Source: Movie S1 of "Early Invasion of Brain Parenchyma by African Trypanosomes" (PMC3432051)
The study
The authors infect mice with fluorescent bloodstream-form trypanosomes, open a small cranial window over the parietal cortex, and film the cortical microvessels of the living, anaesthetised animals by confocal microscopy at different times after infection.

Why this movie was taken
It belongs to the day 1 observations. A C57Bl/6 mouse received 10^6 Trypanosoma brucei brucei 90-13 expressing mOrange (Tbb-O, red) intravenously and was imaged one day later. Alexa 647-conjugated BSA, injected into the blood, marks the vessel lumen (shown in green); blood cells exclude it, so red blood cells appear as dark streaks in the lumen. Hoechst 33342 marks nuclei (blue). The vessel is a postcapillary venule. The paper does not say what the bright green patches away from the vessel are. Single panel; the printed clock runs from 0.00 to 79.87 s over 50 frames, about 1.6 s apart. Scale bar 20 µm.

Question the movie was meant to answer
One day after infection, where are trypanosomes relative to the vessel lumen, and what do they do over time?

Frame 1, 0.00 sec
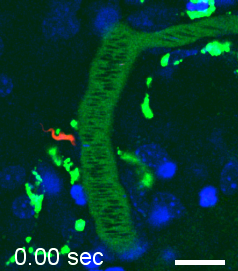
A postcapillary venule is carrying blood through the parietal cortex, and one trypanosome already lies outside its perfused lumen, one day after intravenous infection. Endothelium sealed by tight junctions, backed by basement membrane, pericytes and astrocyte endfeet, normally keeps plasma protein and cells out of the brain tissue. Here the BSA ends sharply at the vessel edge with no diffuse halo, so there is no sign of gross leakage. Dark streaks show red cells moving fast enough to be smeared by the scan; the brief Hoechst streaks are probably nucleated blood cells. One short streak in the lumen carries both mOrange and Hoechst, and is probably a parasite still circulating.

The mOrange parasite outside has a thick body whose blunt end, probably the posterior, lies within a few micrometres of the lumen, while its thin flagellar tip points away into the tissue. Trypanosomes normally swim flagellum first, so this would suit one heading away from the vessel, but a single frame shows neither its route nor its motion. It could occupy the perivascular space or the parenchyma, since the basement membranes are unlabelled.

The bright BSA-channel patches, one curving around a nucleus, may be perivascular phagocytes that have taken up tracer, though their identity is unknown. The movie will test whether this parasite is alive, and whether it migrates, returns or stays put.

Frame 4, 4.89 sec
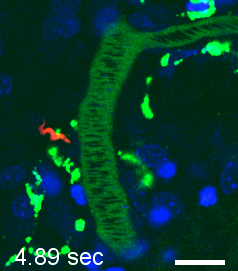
The parasite outside the venule is alive and beating: it has taken a new shape every 1.6 s while the nuclei and tracer-filled patches around it held still, so the bending is its own. In trypanosomes, dynein-driven flagellar waves usually start at the tip and bend the attached cell body. They run at many beats per second, so these are isolated poses, not successive phases of one beat.

The motion has brought almost no travel. The blunt end swung toward the vessel wall at 3.26 s, then returned, while the flagellar tip kept pointing into the tissue and the midbody stayed beside the same small tracer spot. The parasite is probably confined by surrounding matrix or cell processes, or it is alternating forward and reverse swimming. A small mOrange-free spot near the blunt end may be the flagellar pocket–kinetoplast region, which would support calling that end posterior.

Flow continues, and BSA still stops at the lumen edge, so the parasite's thrashing has opened no visible leak.

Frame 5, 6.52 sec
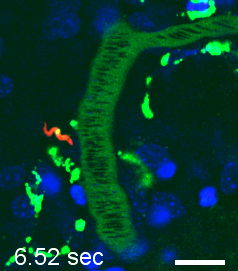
The parasite has slipped a micrometre or two toward the venule, blunt end first, while still bending. Both the blunt end and the flagellar tip shifted that way, and the body went from a compact, kinked shape to a more regular wave. Trypanosomes can back up when flagellar waves run from base to tip, so a brief reversal is possible. Recoil from surrounding tissue would look the same at this frame rate, and the shift is small enough to be part of the earlier swaying. The blunt end remains outside the lumen.

The body now overlaps the small tracer spot, which stayed where it was as the parasite moved. The spot is therefore probably host material that the parasite is sliding against, over or under, rather than BSA the parasite has taken up.

The mOrange-free spot has kept its distance from the blunt end through the change of shape, so it is probably a real part of the cell, consistent with the flagellar pocket–kinetoplast region. Blood flow and the BSA boundary are unchanged.

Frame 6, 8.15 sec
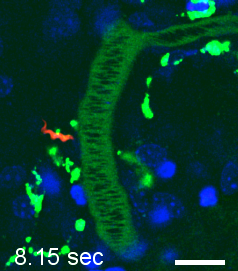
The parasite keeps thrashing in place, and the backward slip of the last interval has not continued. Its blunt end swung sideways by about 2 µm, roughly along the venule wall, while the flagellar tip moved about a micrometre back into the tissue, so the cell pivoted and flattened its bends rather than backing up further. This favours swaying or recoil over sustained reverse swimming. The midbody has slid partly off the fixed tracer spot, which again suggests that the spot is host material the parasite moves past. The blunt end is still a few micrometres outside the lumen.

The mOrange-free spot is not distinct in this pose. A small internal structure such as the flagellar pocket–kinetoplast region would come and go like this as the cell rolls through the thin optical section.

In the side branch, red cells now darken much of the central stream, leaving brighter BSA-labelled plasma along the walls. This fits red cells concentrating at the axis during flow. BSA still ends at the vessel edge.

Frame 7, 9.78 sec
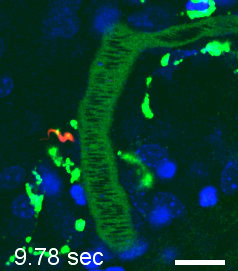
The parasite is still anchored near the venule while its flagellar end sweeps widely. The thin tip has swung about 8 µm and now extends straight out into the tissue, yet the blunt end has shifted only about a micrometre and remains outside the BSA-filled lumen. The rear half has gone from shallow waves to one deep bend. Flagellar beating is therefore reshaping the cell without net travel, probably because surrounding tissue holds the rear end or the body more firmly than the tip. The cell beats while the scan crosses it, so the exact bend shape may be distorted.

The slender tip, now clearly drawn out, fits the free flagellum at the anterior end and strengthens the polarity call. The body again overlaps the stationary tracer spot.

In the side branch the dark red-cell core has shortened, so the earlier pattern was probably a passing stretch of densely packed cells. A very faint mOrange streak in the venule lies beside a Hoechst signal on the same scan line, so it is more likely a passing parasite than noise, though one short streak cannot settle it.

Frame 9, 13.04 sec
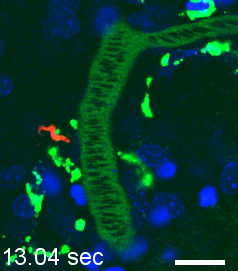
The parasite has contracted into a tight zigzag and then stretched out again, ending slightly farther from the venule. At 11.41 s the front of its body had pulled in, the thin flagellar tip seemed to curl back beneath it, and the blunt end had swung about 2 µm along the vessel wall. By 13.04 s the front had extended roughly 6 µm into the tissue and the blunt end had followed by only 1–2 µm, leaving about 4 µm between it and the lumen. Most of the change is therefore straightening. A small flagellum-first advance is possible, but it is still within the range of earlier swaying. The detached-looking tip probably passes out of the focal plane, so some motion is hidden.

The stationary tracer spot now lies beside a bend, separate from the body, which strengthens the case that it is host material.

Red-cell streaks again span the side branch, confirming that the dense core was transient. The faint mOrange streak has not recurred, leaving its identity unresolved.

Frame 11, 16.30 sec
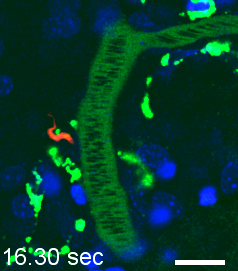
The parasite has lost the small outward shift of the last interval, so that was swaying rather than the start of migration. At 14.67 s its front half drew back and its blunt end swung about 4 µm along the venule wall. By 16.30 s that end had swung back, remaining roughly 3 µm outside the lumen. The thin flagellar tip has come round to run nearly parallel to the vessel instead of out into the tissue.

The body crossed the stationary tracer spot, then bent around it. The spot or its host cell could be an obstacle the parasite pivots on, but they may simply lie at different depths.

The mOrange-free spot reappeared at 14.67 s, about 2 µm from the blunt end as before, and is indistinct again now. Its return at the same place supports a real structure that the cell rolls in and out of focus, consistent with the flagellar pocket–kinetoplast region and the posterior call. Flow and BSA containment are unchanged.

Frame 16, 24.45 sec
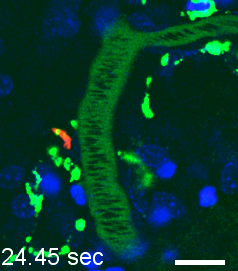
The parasite has probably turned end for end without leaving its place beside the venule. By 17.93 s its blunt end had swung about 10 µm, and the body lay along the vessel wall with that thick end at one side and a thin flagellar thread looping from the other. It folded into a compact V at 19.56 s. When it reopened at 21.19 s, the blunt end, marked by the mOrange-free spot, pointed into the tissue and a slender end toward the lumen, roughly the reverse of its earlier polarity. The ends could have been confused while the cell was folded, or hidden by tilt out of focus, as the shorter visible body at 24.45 s suggests.

If the turn is real, my idea that the rear end was held firmly is wrong: there is room for a U-turn. In culture, trypanosomes tumble like this when little resists them and base-to-tip beats keep interrupting the tip-to-base ones; in tight mesh about half of the persistent swimmers back out steadily instead (PMC3499580). Staying put may therefore reflect alternating beats as much as tight surroundings. Although the slender end now faces the venule, it stays about 3 µm outside, with no sign of re-entry. Flow and BSA containment are unchanged.

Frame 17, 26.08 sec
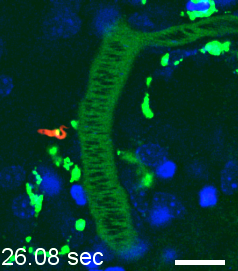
The parasite has uncoiled beside the venule, and its polarity is now clear, which strengthens the end-for-end turn I inferred. The thick end lies out in the tissue with the mOrange-free spot again about 2 µm from it, where the flagellar pocket-kinetoplast region would be. The opposite end tapers into a thin hook near the vessel, which fits a bending anterior flagellum.

The blunt end now reaches about 5 µm farther into the tissue, and the body has slid across the stationary tracer spot, which now sits near the front hook. The cell may have backed away from the vessel, but part of this change could be straightening or untilting into the focal plane, because the visible body was foreshortened before.

Although its flagellar end faces the venule, the parasite has not come closer: the hook remains about 4 µm outside the lumen. Facing the vessel is therefore not evidence of return. Flow continues and BSA stays contained.

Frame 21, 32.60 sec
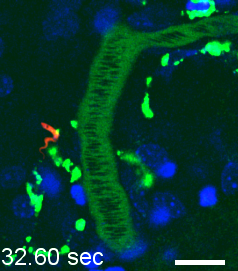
The parasite is sweeping its flagellar end away from the venule while its rear stays almost in place, so it is turning rather than travelling. The front reached within about 3 µm of the lumen at 27.71 s, then swung along the vessel wall, and by 32.60 s had folded back into the tissue. There the thin flagellum trails past the tracer-filled patches. The tip has moved over 10 µm, but the blunt end only about 3-4 µm. The backing away I suggested last time has not continued, so straightening or tilt explains it better.

The body still bends beside the fixed tracer spot, which could be a pivot if both lie at the same depth. The mOrange-free spot keeps its place near the blunt end in several poses, supporting the posterior call. A faint Hoechst tint at the midbody bend may be the parasite's nucleus, though it is barely above noise.

The parasite approached the wall but did not re-enter. BSA stays contained.

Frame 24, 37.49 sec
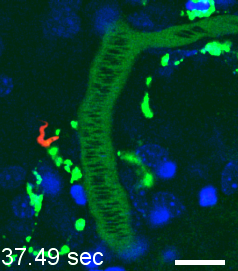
The parasite is making a second large turn outside the venule, and this one can be followed in successive frames because the mOrange-free spot and the thin flagellum mark opposite ends. The blunt end held still until 34.23 s, then swung round toward the vessel, about 10 µm in all, while the flagellum swept the other way from trailing past the tracer patches to pointing into the tissue. The body's middle shifted only a micrometre or two. Both ends rotated in the same sense, which makes the earlier end-for-end turn more believable and again argues against a fixed rear. Beating against close surroundings, with no clear path forward, could turn the cell this way, and so could alternation between forward and reverse beats.

The fixed tracer spot, which overlapped the midbody at 34.23 s, now lies just under 1 µm beyond the blunt end. The body has therefore slid several micrometres past it, so one fixed point of attachment is unlikely and my pivot idea is weaker. Looser contact with the unlabelled host cell around the spot remains possible. The flagellum no longer faces the lumen, and the nearest part of the cell is about 8 µm from it, so there is no sign of return. Flow and BSA containment persist.

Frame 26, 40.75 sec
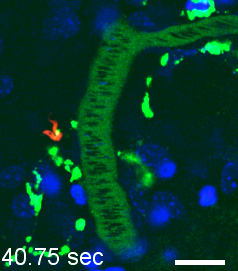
The parasite has refolded outside the venule without travelling. Its blunt end, which had been facing the vessel, dropped away by 39.12 s and pointed back into the tissue by 40.75 s, a swing of about 6 µm. The flagellum kept much the same heading, and its tip shifted about 5 µm. The cell is therefore flexing into a V, with the bend toward the vessel, rather than completing another turn. That bend is now about 7 µm from the lumen, so the small approach comes from reshaping and is not evidence of return.

The stationary tracer spot was beside a kink at 39.12 s and is now overlapped by the body. Repeated separation and overlap suggests the parasite stays within the same small territory, probably passing above or below host material. The mOrange-free spot again lies about 2 µm from the blunt end, and a pinkish midbody patch at 39.12 s tentatively supports the Hoechst-stained nucleus.

Red cells again fill the side branch after a plasma-rich stretch; BSA stays contained.

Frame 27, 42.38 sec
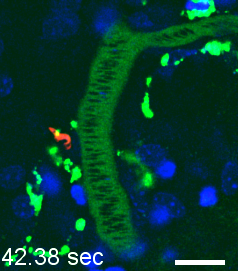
The parasite has completed another end-for-end turn: it opened its V and threw its flagellar end toward the venule, reversing the orientation it had at 37.49 s. This is its largest single-interval sweep in this part of the movie. The front moved roughly 15 µm, from pointing into the tissue to a hook curling beside the vessel, while the blunt end, already turned into the tissue, followed by only about 3 µm. The mOrange-free spot still lies 2-3 µm from the blunt end, so the polarity is secure and this is the anterior swinging round.

The tracer spot stayed put but now overlaps the rear of the body instead of the front limb. Some of the cell has therefore slid past it flagellum first, although unfolding contributes. The doubled hook could be a curled flagellum or one that beat during the scan.

The hook's outer edge is about 3 µm from the lumen, a distance the parasite has reached before without entering. The turn has redirected it within the same territory. BSA remains contained.

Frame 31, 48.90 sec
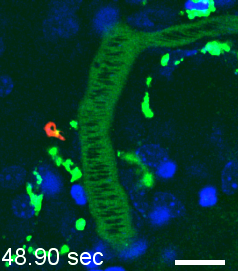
The parasite has turned end for end again beside the venule, then curled up without leaving its territory. At 44.01 s its blunt end, with the mOrange-free spot, still pointed into the tissue and its flagellar hook lay near the vessel. By 45.64 s the body was folded into a U with the thick end about 3 µm from the lumen and the thin end trailing over the tracer patches. Both ends had moved roughly 10 µm in opposing directions within one frame. At 47.27 s the long flagellum clearly curled into the tissue, confirming the reversal.

By 48.90 s the front half has drawn into a loop, with the flagellum probably folded back across the body. Such tight coiling shows how flexible the cell is, and fits beating that repeatedly reorients it without sustained progress.

The tracer spot stood clear of the body at 45.64 s, then was overlapped again, so the parasite is still moving past it. The closest end is now about 6 µm from the lumen, and BSA remains contained.

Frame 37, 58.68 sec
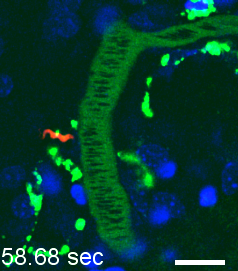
The parasite has uncoiled and, for about eight seconds, flexes without turning end for end, a quieter spell than the repeated reversals before it. From 50.53 s the thick end faces the venule and the thin flagellum points into the tissue, the same orientation as at the start. The mOrange-free spot near the thick end at 52.16-55.42 s supports that polarity.

The blunt end came about 3 µm closer as the loop opened, then stayed roughly 3 µm from the lumen while swinging up to 3 µm along the wall. Straightening explains most of that approach. By 58.68 s the front has curled into a hook. With its flagellum aimed away from the vessel, a freely swimming trypanosome should leave; this one does not, so confinement, or beating that alternates in direction, still seems likely.

The body overlaps the tracer spot throughout, but earlier separations argue against firm attachment. A pinkish midbody patch recurs, modestly strengthening the nuclear reading. BSA remains contained.

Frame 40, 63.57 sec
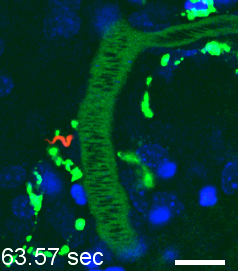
The parasite has kept its thick end toward the venule and its flagellum in the tissue, extending to about 13 s the spell without an end-for-end turn, yet it still makes no headway. The mOrange-free spot, about 2 µm from the blunt end at 60.31 and 61.94 s, secures that polarity.

The blunt end swung about 3-4 µm along the wall by 60.31 s, paused, then swung back by 63.57 s, staying about 3 µm outside the lumen. The flagellum meanwhile lifted and hooked back at 61.94 s, then swept the other way. The thick rear has buckled into a deep V. This fits flagellar bending spread along the whole cell, with forces that largely cancel and leave little net thrust.

The body, which overlapped the tracer spot at 61.94 s, now only borders it. The edges are too close to tell separation from contact, so this pose says little about attachment. Red cells still flow, brief Hoechst specks pass in the lumen, probably nucleated blood cells, and BSA stays contained.

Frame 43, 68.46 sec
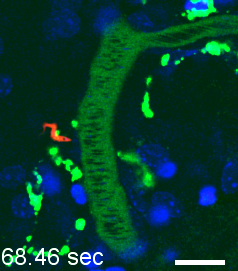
The parasite keeps its thick end toward the venule, now about 18 s without turning end for end, and is still beating without travelling. It flattened into a shallow arch by 65.20 s as the blunt end swung about 4 µm along the wall. The front then curled into a hook at 66.83 s, with the thin flagellum folded under it. By 68.46 s the body had reopened into a stepped wave and the blunt end had swung most of the way back, still 3-4 µm outside the lumen. Such reversible bending fits local confinement rather than migration or return.

The body overlaps the stationary tracer spot again, most tightly when the hook curled round it, but earlier separations make a lasting attachment unlikely.

The mOrange-free spot again lies 2-3 µm from the blunt end, and a faint Hoechst-tinted dot now sits beside it, separate from the midbody patch seen at 66.83 s. These could be kinetoplast and nucleus, supporting the posterior call, though both are near the noise. BSA remains contained.

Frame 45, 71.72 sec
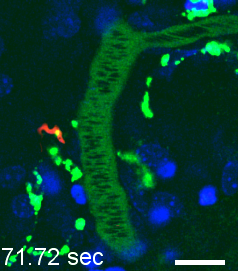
The parasite has shifted a little away from the venule, flagellum first, while keeping its thick end toward the vessel, now for about 21 s without an end-for-end turn. The blunt end withdrew about 3 µm over two successive intervals, widening its gap from the lumen from nearly 4 to about 6.5 µm, and the front moved about 2 µm deeper into the tissue. The body also slid roughly 1 µm past the fixed tracer spot it still overlaps, so bending alone may not explain the shift. Normal forward swimming would do this, but the distance is still within earlier swaying. The free flagellum has swung round to trail roughly parallel to the vessel, its base probably out of focus.

The mOrange-free spot lay 2-3 µm from the blunt end at 70.09 s, supporting that polarity.

A tiny mOrange streak appears inside the lumen at 71.72 s, as at 9.78 s. It is probably a circulating parasite caught on one or two scan lines, since specks this bright are much rarer in the surrounding tissue, but a faintly autofluorescent blood cell is not excluded. BSA remains contained.

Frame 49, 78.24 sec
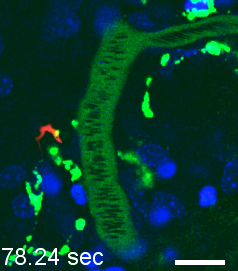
The parasite outside the venule is still swaying within its small territory, and its slight withdrawal from the vessel did not become migration. The blunt end swung back to about 4.5 µm from the lumen at 73.35 s, held near there until 76.61 s, then drew away to about 7-8 µm as the front folded into a deep arch. The outward shift I read last time as possible forward swimming was therefore reversible. The flagellum also swung out into the tissue and back to trailing beside the vessel. The thick end has faced the venule for about 28 s, with the mOrange-free region still near it, while the body slides over the same tracer spot.

Two mOrange streaks cross the lumen at 73.35 s, one overlapping a Hoechst signal. An mOrange cell carrying DNA fits a circulating trypanosome better than noise, though overlap with a passing nucleated cell is possible. Neither streak persists, so neither shows arrest at the wall. BSA remains contained.

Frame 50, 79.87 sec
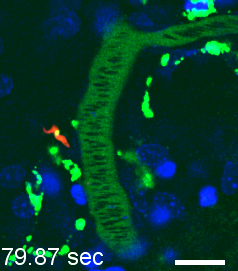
The parasite ends the movie as it began, beating outside the venule with its thick end toward the vessel. The blunt end has come back about 3 µm, to roughly 5 µm from the lumen, and the body has slid a similar distance backward past the fixed tracer spot, which now lies at midbody. The arch has opened and the flagellum, which trailed beside the vessel, has lifted by about 10 µm. A brief reversal or elastic recoil could explain this, and it cancels most of the last withdrawal.

Over 80 s, vigorous beating and four probable end-for-end turns left the cell's centre only about 2 µm from where it started, with no re-entry. This trypanosome is alive but stays local. Close surroundings could hold it, or tumbling could simply cancel its thrust; the movie does not say which. Intravenous infection implies that it left the blood, but the crossing was not filmed, and perivascular space and parenchyma remain indistinguishable.

Another tiny mOrange streak, partly Hoechst-tinted, appears in the lumen near the wall, probably a circulating parasite; one frame cannot show adhesion. BSA remains contained, so its presence outside needs no ongoing gross leak.

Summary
The postcapillary venule carries blood throughout, its endothelium and surrounding layers holding labelled BSA sharply within the lumen. One trypanosome is already outside at 0.00 s. Its flagellum continually bends the attached cell body, giving a new shape in nearly every frame, yet this work produces almost no lasting travel: the cell's centre ends about 2 µm from where it began, and its wandering stops growing after roughly 13 s.

The parasite begins with its thick, probably posterior end toward the vessel. It sways until about 16 s, then probably turns end for end four times: at 16–21 s, back at 34–37 s, again at 37–42 s, and back once more at 44–46 s. From then on it keeps its starting orientation while flexing. Its nearest part ranges roughly 2–9 µm from the lumen, and small approaches and withdrawals cancel. Surrounding matrix or cell processes may confine it loosely. Alternating beat direction could do the same job: in culture, trypanosomes meeting little resistance tumble without travelling, while in narrow pillar arrays or collagen about half of the persistent swimmers move steadily backward (PMC3499580).

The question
The movie answers partly. One day after infection, at least one live trypanosome lies outside the perfused lumen, clearly so at 0.00, 13.04, 37.49, 58.68 and 79.87 s. Over 80 s it beats and turns locally without re-entering or migrating steadily deeper. Brief mOrange streaks in the lumen (0.00, 9.78, 71.72, 73.35 and 79.87 s), several with Hoechst signal, are probably circulating parasites. They are rare here, against dozens per frame in the same paper's day 2 Movie S4, and none shows arrest at the wall.

The crossing was not filmed, so its route and timing are unknown. With basement membranes unlabelled, perivascular space and parenchyma cannot be distinguished. One parasite beside one vessel also cannot show how common this is.

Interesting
1. The parasite reverses without leaving its territory, clearest at 34–37 and 44–46 s. Tumbling may let the cell probe for openings, or may simply result from alternating beats. I am confident of the turning and unsure of its cause and purpose. Fast volumetric imaging with labelled matrix, resolving wave direction and comparing normal and motility-mutant parasites, would test this.

2. BSA stays contained although a parasite lies outside; nothing here resembles the tracer-filled perivascular space in the same paper's day 2 Movie S5. Crossing may not require lasting barrier breakdown, or the vessel may have resealed. I am confident there is no gross leak, but the tissue is displayed at its black floor, so slight leakage could be hidden, and if the bright patches hold BSA, some tracer left earlier. Filming crossings with small and large tracers and labelled junctions would help.

3. The parasite stays within about 1.3 µm of one stationary tracer spot for the whole movie, overlapping it in most frames and clearing it briefly (17.93, 37.49 and 45.64 s). The body slides past the spot by several micrometres, so one fixed attachment point is unlikely, but loose contact with an unlabelled part of that host cell is not excluded. Some trypanosomes do anchor to host cells, by the posterior end with the flagellum free (a fish species, PMC6759355); here both ends sweep. The patches may be perivascular phagocytes storing BSA; that identity is a guess. Macrophage and basement-membrane labels, three-dimensional imaging, and macrophage depletion would test it.

